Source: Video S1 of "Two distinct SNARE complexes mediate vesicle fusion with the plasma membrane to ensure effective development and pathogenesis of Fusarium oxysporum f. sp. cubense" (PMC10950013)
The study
The authors study SNAREs, proteins that help vesicles dock and fuse with target membranes, in Fusarium oxysporum f. sp. cubense tropical race 4. They delete SNARE genes, tag the proteins with GFP, and examine growth, secretion and infection of banana. FocSso1 is the fungal counterpart of yeast Sso1, a SNARE needed for exocytosis.

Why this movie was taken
It is part of the live imaging of FocSso1 in a hypha. Green is GFP fused to FocSso1; there is no second marker. The fusion construct used the native FocSSO1 promoter and was put into the FocSSO1 deletion mutant; the strain is not restated for this movie. Imaging was by spinning-disk confocal microscope with a 100× oil objective. Single panel, 153 frames; the printed clock runs from 0.206 s to 59.789 s, so about 0.4 s per frame if evenly spaced. No scale bar is visible in the frames seen.

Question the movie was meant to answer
Where is the GFP-FocSso1 signal in the hypha, and does its position or brightness change over about one minute?

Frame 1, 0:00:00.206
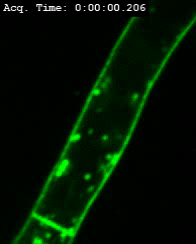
A hypha of the banana wilt fungus is a tube of compartments divided by cross-walls (septa), each lined by plasma membrane. Sso1-type proteins are plasma-membrane syntaxins: in yeast, Sso1 pairs with Sec9 and with the vesicle SNARE Snc1, zipping the two membranes together so that secretory vesicles release enzymes and wall material. Such a SNARE is itself a membrane protein, so it must be delivered to the surface and can be retrieved by endocytosis. The movie asks whether GFP-FocSso1 holds its place or moves over one minute.

At the start, FocSso1 lines the plasma membrane continuously along both flanks of the compartment, with no growing tip in view, so this target SNARE is not confined to an apex here. The septum is brighter than the flanks, probably because two plasma membranes lie back to back there, though local enrichment is possible. FocSso1 also sits on discrete internal bodies: small puncta in the interior and larger, brighter patches against the side membrane and near the septum. These could be endosomes, Golgi-derived carriers, membrane infoldings or material bound for the vacuole; without a second marker they cannot be told apart. The otherwise dark interior suggests little freely soluble GFP. One frame cannot show which bodies are mobile.

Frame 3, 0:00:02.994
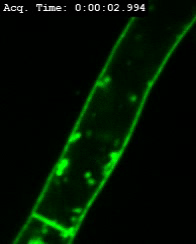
FocSso1 now separates into a steady surface pool and a restless internal one. The plasma membrane along both flanks and the septum keep the same outline and similar brightness over these 3 s, so any delivery and retrieval of the SNARE there is too small or too balanced to show.

The small bodies are rearranged. Two interior puncta lie closer together, puncta appear beside the flank just above the septum, and one mid-compartment punctum is no longer visible. On the opposite flank a patch gives way to a two-lobed one slightly farther from the septum. The clock jumps 2.4 s between the first and second frames, so these bodies cannot be matched one to one: each could have moved, been replaced, or left the thin confocal plane rather than fused with a membrane. The larger flank patches stay anchored but change shape slightly, as though made of clustered smaller bodies or folded membrane.

In other filamentous fungi, kinesin-3 and dynein carry early endosomes long distances along microtubules in both directions (PMC4148197). Neither that nor local jostling in the cytoplasm can be excluded across the gap.

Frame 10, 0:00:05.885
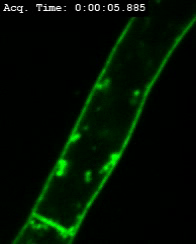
The paired interior bodies behave as one linked unit: they turn back and forth over these 3 s, from oblique to nearly crosswise to nearly lengthwise, while staying in contact and barely travelling. They could be two tethered endosomes or one lobed compartment; turning in place fits cytoplasmic jostling better than a sustained motor-driven run.

The anchored patches also remodel. One side patch resolves into two lobes, and the opposite one draws out into a thinner, beaded strand leaning off the plasma membrane, so both look like clusters or folded membrane rather than solid deposits. The puncta just above the septum dwindle one after the other, and across it a large bright body gives way to small ones under the septum. Fusion, dispersal or drift out of the focal plane could each explain these changes.

The surface and septal FocSso1 keeps its position and shows no gain that these losses could have fed. It is instead nearly a tenth dimmer than at the start, and so are the internal bodies, a shared fade that photobleaching would probably give.

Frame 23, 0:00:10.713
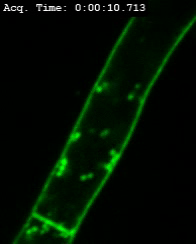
The FocSso1-bearing bodies keep shifting within a local neighbourhood while the surface pool holds still, which fits a crowded, stirred cytoplasm better than long-range transport. The linked pair turns from nearly lengthwise to crosswise by about 9 s, then largely holds that orientation as its two lobes become clearer. It barely travels, so tethered bodies or a dumbbell-shaped compartment both remain possible.

One small punctum drifts inward and away from the septum for about 3 s, covering roughly a quarter of the hyphal width, before it is lost. Such slow drift does not require a motor. A mid-compartment body sharpens gradually from a faint haze, and two bodies near the opposite flank swap relative brightness. Both changes suggest movement through the focal plane rather than loading with new SNARE.

The beaded strand pulls back into a lobed patch at the flank, and across the septum the small bodies regroup into clumps. Attached clusters are therefore flexible, but no fusion with the plasma membrane is resolved.

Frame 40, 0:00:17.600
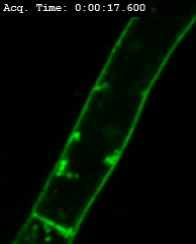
The anchored FocSso1 patches now look like places where mobile bodies gather. The linked pair, which had barely travelled before, drifts about a quarter of the hyphal width toward the nearest side patch between about 12 and 15 s, then abuts it as a short beaded chain. The chain swings but stays beside the patch with its beads still distinct. This suggests docking or tethering without complete fusion, although overlap within the optical section could look similar. A motor or cytoplasmic stirring could have carried the pair there.

The opposite patch extends a beaded arm and then draws it into a compact clump, supporting clustered bodies or flexible membrane over a solid deposit. The mid-compartment body blurs into haze by about 15 s, as expected if it leaves focus. Across the septum, clumps separate into puncta.

FocSso1 along the flanks and septum keeps its position while fading to about three quarters of its starting brightness. The anchored patches fade too, so this looks like photobleaching rather than a shift of SNARE between surface and interior.

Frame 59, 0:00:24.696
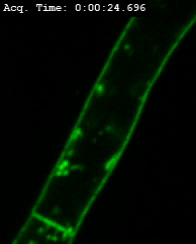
The anchored FocSso1 patches now appear to give out small bodies as well as gather them. From about 18.7 s, the middle patch on one flank extends a tail toward the septum. The tail becomes a beaded string by 21 s, and by 22.5 s bodies span most of the gap to the next patch. At 24.7 s one body sits between the two, nearer the lower patch. This could be shedding and local transfer along the cell cortex, or a flexible tubule moving in and out of the optical section.

The linked pair stays beside the lower patch without merging, even showing a small gap at 22.5 s, which favours loose tethering over fusion. Its beads blend into one smooth rod at about 20.5-23.5 s and then show again, so a single lobed or tubular compartment is as likely as two bodies. The opposite patch briefly forks, then flattens against the plasma membrane; incorporation is not shown. The mid-compartment haze resolves into an arc, then a row of puncta, consistent with a curved tubule or string of vesicles entering focus.

Flank and septal FocSso1 keeps its place but is down to about two thirds of its starting brightness, fading along with the patches.

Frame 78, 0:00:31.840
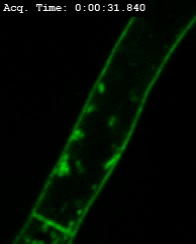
The upper flank cluster visibly sheds a FocSso1-bearing body, the clearest release so far. The patch, which had alternated between two bodies and one, stretches along the flank at 31.1 s and splits at 31.5 s. The new body then slides along the cortex toward the septum, covering about a quarter of the hyphal width in 0.7 s. This short, straight run is more directed than the earlier tumbling and could be motor-driven.

Contact between the linked bodies and the lower patch proves reversible. Still touching at 25.8 s, the pair shows a gap from about 26.6 s and swings from crosswise to nearly lengthwise by 30.7 s. Its centre hardly moves, so the near end pivots away rather than the whole body departing, and no fusion is visible. It turns as a short rod, favouring one elongated compartment or a tight tether. A second two-lobed body in mid-compartment also turns lengthwise, which fits cytoplasmic jostling.

The body between the middle and lower patches lingers until about 31 s. By 31.8 s the lower patch tapers up into its place and gains signal as the gap loses it, consistent with joining, although overlap could look the same.

Flank and septal FocSso1 keeps its position, at about 60% of its starting brightness.

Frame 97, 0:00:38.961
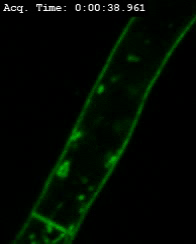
The flank clusters appear to exchange FocSso1 in both directions. The lower patch's taper detaches as a small body that moves stepwise along the cortex to just below the middle patch by 37.8 s, then dims. This reverses the earlier apparent transfer and suggests shuttling between tethered clusters, whether by a motor or by cytoplasmic drift. The body released from the upper patch stops about halfway to the middle patch at 32.2 s, stays for 2 s, then fades without visibly joining it.

Some bodies are elongated membranes that look round when seen end-on. Beside the middle patch a thin rod lengthens until 33.7 s, then shortens to half by 35.2 s while its peak brightens by about 70% relative to the membrane. That fits tilting end-on or contraction better than loss. The linked pair is likewise a thin rod from 33 to 35 s, then shortens to a faint punctum nearer the septum. Above the septum, puncta give way to a curved chain at 34 s, short rods at 35 s, and separate bodies by 36.7 s.

Across the septum, puncta give way from about 35 s to strands reaching the septum. Farther away, two bodies lie together at 37.8 s and look like one elongated body at 39 s, from tethering, fusion or overlap.

The flank and septal pool keeps its place, at about half its starting brightness.

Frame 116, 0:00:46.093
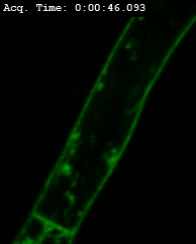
Material now gathers in the gap between the two flank clusters, and both clusters shrink, supporting loose assemblies of small membranes over solid deposits. A small body appears just below the middle patch at 41.6 s and moves inward and toward the septum by 43 s, so it more likely comes from the middle patch than from the lower one. From about 45 s, beads and haze bridge the gap. By 46 s the bridge has roughly doubled relative to the membrane, while the middle patch has lost about a fifth and the lower patch, now a rounded core, slightly less. Shedding into the gap fits best, though part of either patch may have left focus.

Tubule-like forms recur. Between the lower patch and the septum a faint punctum draws out into a thin crosswise rod by 41 s. The rod tilts toward the lower patch by 42 s, dwindles to a small body beneath it, and shows as a rod again by 46 s. Nearer the septum, a round body present since 41 s becomes a bent chain. At mid-compartment, slender strands lie obliquely against the opposite flank from 45 s, either membrane infoldings or tubules alongside it. Across the septum, the strands meeting it form a small loop.

The distant elongated body gives way to separate puncta, weakening the case for lasting fusion. Flank and septal FocSso1 keeps its place and continues its gradual fade.

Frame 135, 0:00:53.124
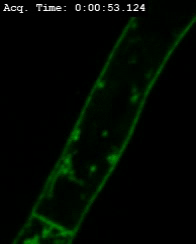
The lower flank cluster now takes up the bridging membrane and becomes a hub from which FocSso1-bearing strands extend, strengthening the case for tubules alongside separate vesicles. At 46.8-47.6 s the bridge is a strand lying just below the middle patch. By 48.3 s it has moved down into the lower patch, which gains signal relative to the membrane as the gap empties, while the middle patch does not recover fully. Transfer from one cluster to the other fits this, though focus could contribute.

From 49.4 s, a strand runs from the lower patch toward the septum, just inside and nearly parallel to the plasma membrane, and lasts to 53.1 s. The rod that had lain beneath the patch joins it as a tail at about 49 s, then swings inward without detaching. Tail and strand border a dark space that could be a vacuole pressing membranes aside, though no marker shows one. In a related fungus, a vacuolar-membrane SNARE also marks moving puncta and tubules (PMC8303533).

On the opposite flank, the oblique strand gives way to a compact body slightly off the membrane by 53.1 s, through retraction or focus drift. Two round puncta brighten in the interior, probably entering focus.

Flank and septal FocSso1 keeps its place, now below half its starting brightness.

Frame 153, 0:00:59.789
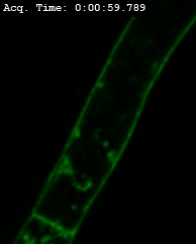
The tubule-like tail on the lower flank cluster links up with a mobile body and keeps it. The nearby punctum becomes a short rod that swings toward the tail, and at 55.0 s the two lie end to end as one beaded chain. At 55.3 s a faint swelling marks the tail tip; it brightens there by 56 s, so the body probably stayed attached and briefly left focus. The body becomes two-lobed and follows as the tail swings toward the septum, and from about 59 s they form one hooked, beaded chain running back to the cluster. Tethering, fusion or overlap could each produce this, and no transfer of FocSso1 into the cluster is shown. The strand beside the flank shortens and fades, through retraction or loss of focus. The tail's sweep around the dark space still fits a flexible membrane bordering a vacuole.

Over the minute, FocSso1 holds its place along the flanks and septum while internal membranes continually rearrange. The surface ends at about 45% of its starting brightness and the septum at about 40%. The patches fade to a similar extent, which points to photobleaching rather than redistribution, though no control excludes protein loss. Balanced exocytosis and endocytosis would also be invisible here; photobleaching recovery would test turnover, and endosome, Golgi or vacuole markers would identify these bodies.

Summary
GFP-FocSso1 occupies two pools in this hypha: a positionally stable one on the plasma membrane and septum, and a changing one on internal membranes. As an Sso1-type SNARE, the surface pool is expected to receive secretory vesicles, but no fusion event is resolved. Internally, a linked pair of bodies tumbled from about 3 to 11 s, drifted to the lower flank patch at 12-15 s, and pivoted away from it between 26.6 and 30.7 s without visibly merging. The flank patches kept roughly the same sites while changing shape and exchanging material. The upper patch released a body that slid along the cortex at 31-32 s. Membrane gathered between the middle and lower patches at 45-47 s and passed into the lower one by 48.3 s. A rod joined the lower patch as a tail at about 49 s, met a mobile body at 55.0 s, and ended in a hooked chain. This suggests loosely tethered vesicles and tubules, although focus changes could contribute.

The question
FocSso1 lines both flanks and the septum, and also sits on internal puncta, cortical patches and tubule-like strands. The surface distribution keeps its place from 0.2 to 59.8 s, whereas internal bodies move and remodel throughout. Brightness declines smoothly at the surface and inside together: the flanks end at about 45% and the septum at about 40% of their starting level, with patches falling to a similar extent and no visible shift between pools. Photobleaching is the likely cause, but without a bleaching control protein loss cannot be excluded. The movie shows no growing tip, does not identify the internal organelles, and cannot reveal balanced exocytosis and endocytosis.

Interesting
1. Cortical patches persist near the same flank sites for a minute yet shed and take up small bodies. They could be tethered endosomes, vacuole-associated membranes or plasma-membrane infoldings. Persistence and one release are clear; transfer between patches is probable; identity is uncertain. FM4-64 time courses, organelle markers and correlative electron microscopy could distinguish these.

2. Many "puncta" may be tubules seen end-on: one rod halved its length by 35.2 s as its peak brightened. Strands also border a dark space near the septum from 49.4 s. In *Aspergillus oryzae*, a vacuolar-membrane SNARE marks moving puncta and tubules as well as round vacuoles (PMC8303533), so FocSso1 may reach such membranes during recycling or turnover. Tubule-like shape is convincing; a vacuole is a guess. Co-imaging a vacuolar-membrane marker and a lumen dye such as CMAC, with fast z-stacks, would test this.

3. Across the septum, puncta give way to strands that reach it from about 35 s and form a small loop by 43-46 s. They could be membranes tethered at the septum or pore, or merely overlapping it. *A. oryzae* directs some secretion to septa (PMC8303533), but contact here is uncertain and no passage is seen. A septal-pore marker with z-stacks could test contact; photoactivating FocSso1 in one compartment could test exchange.

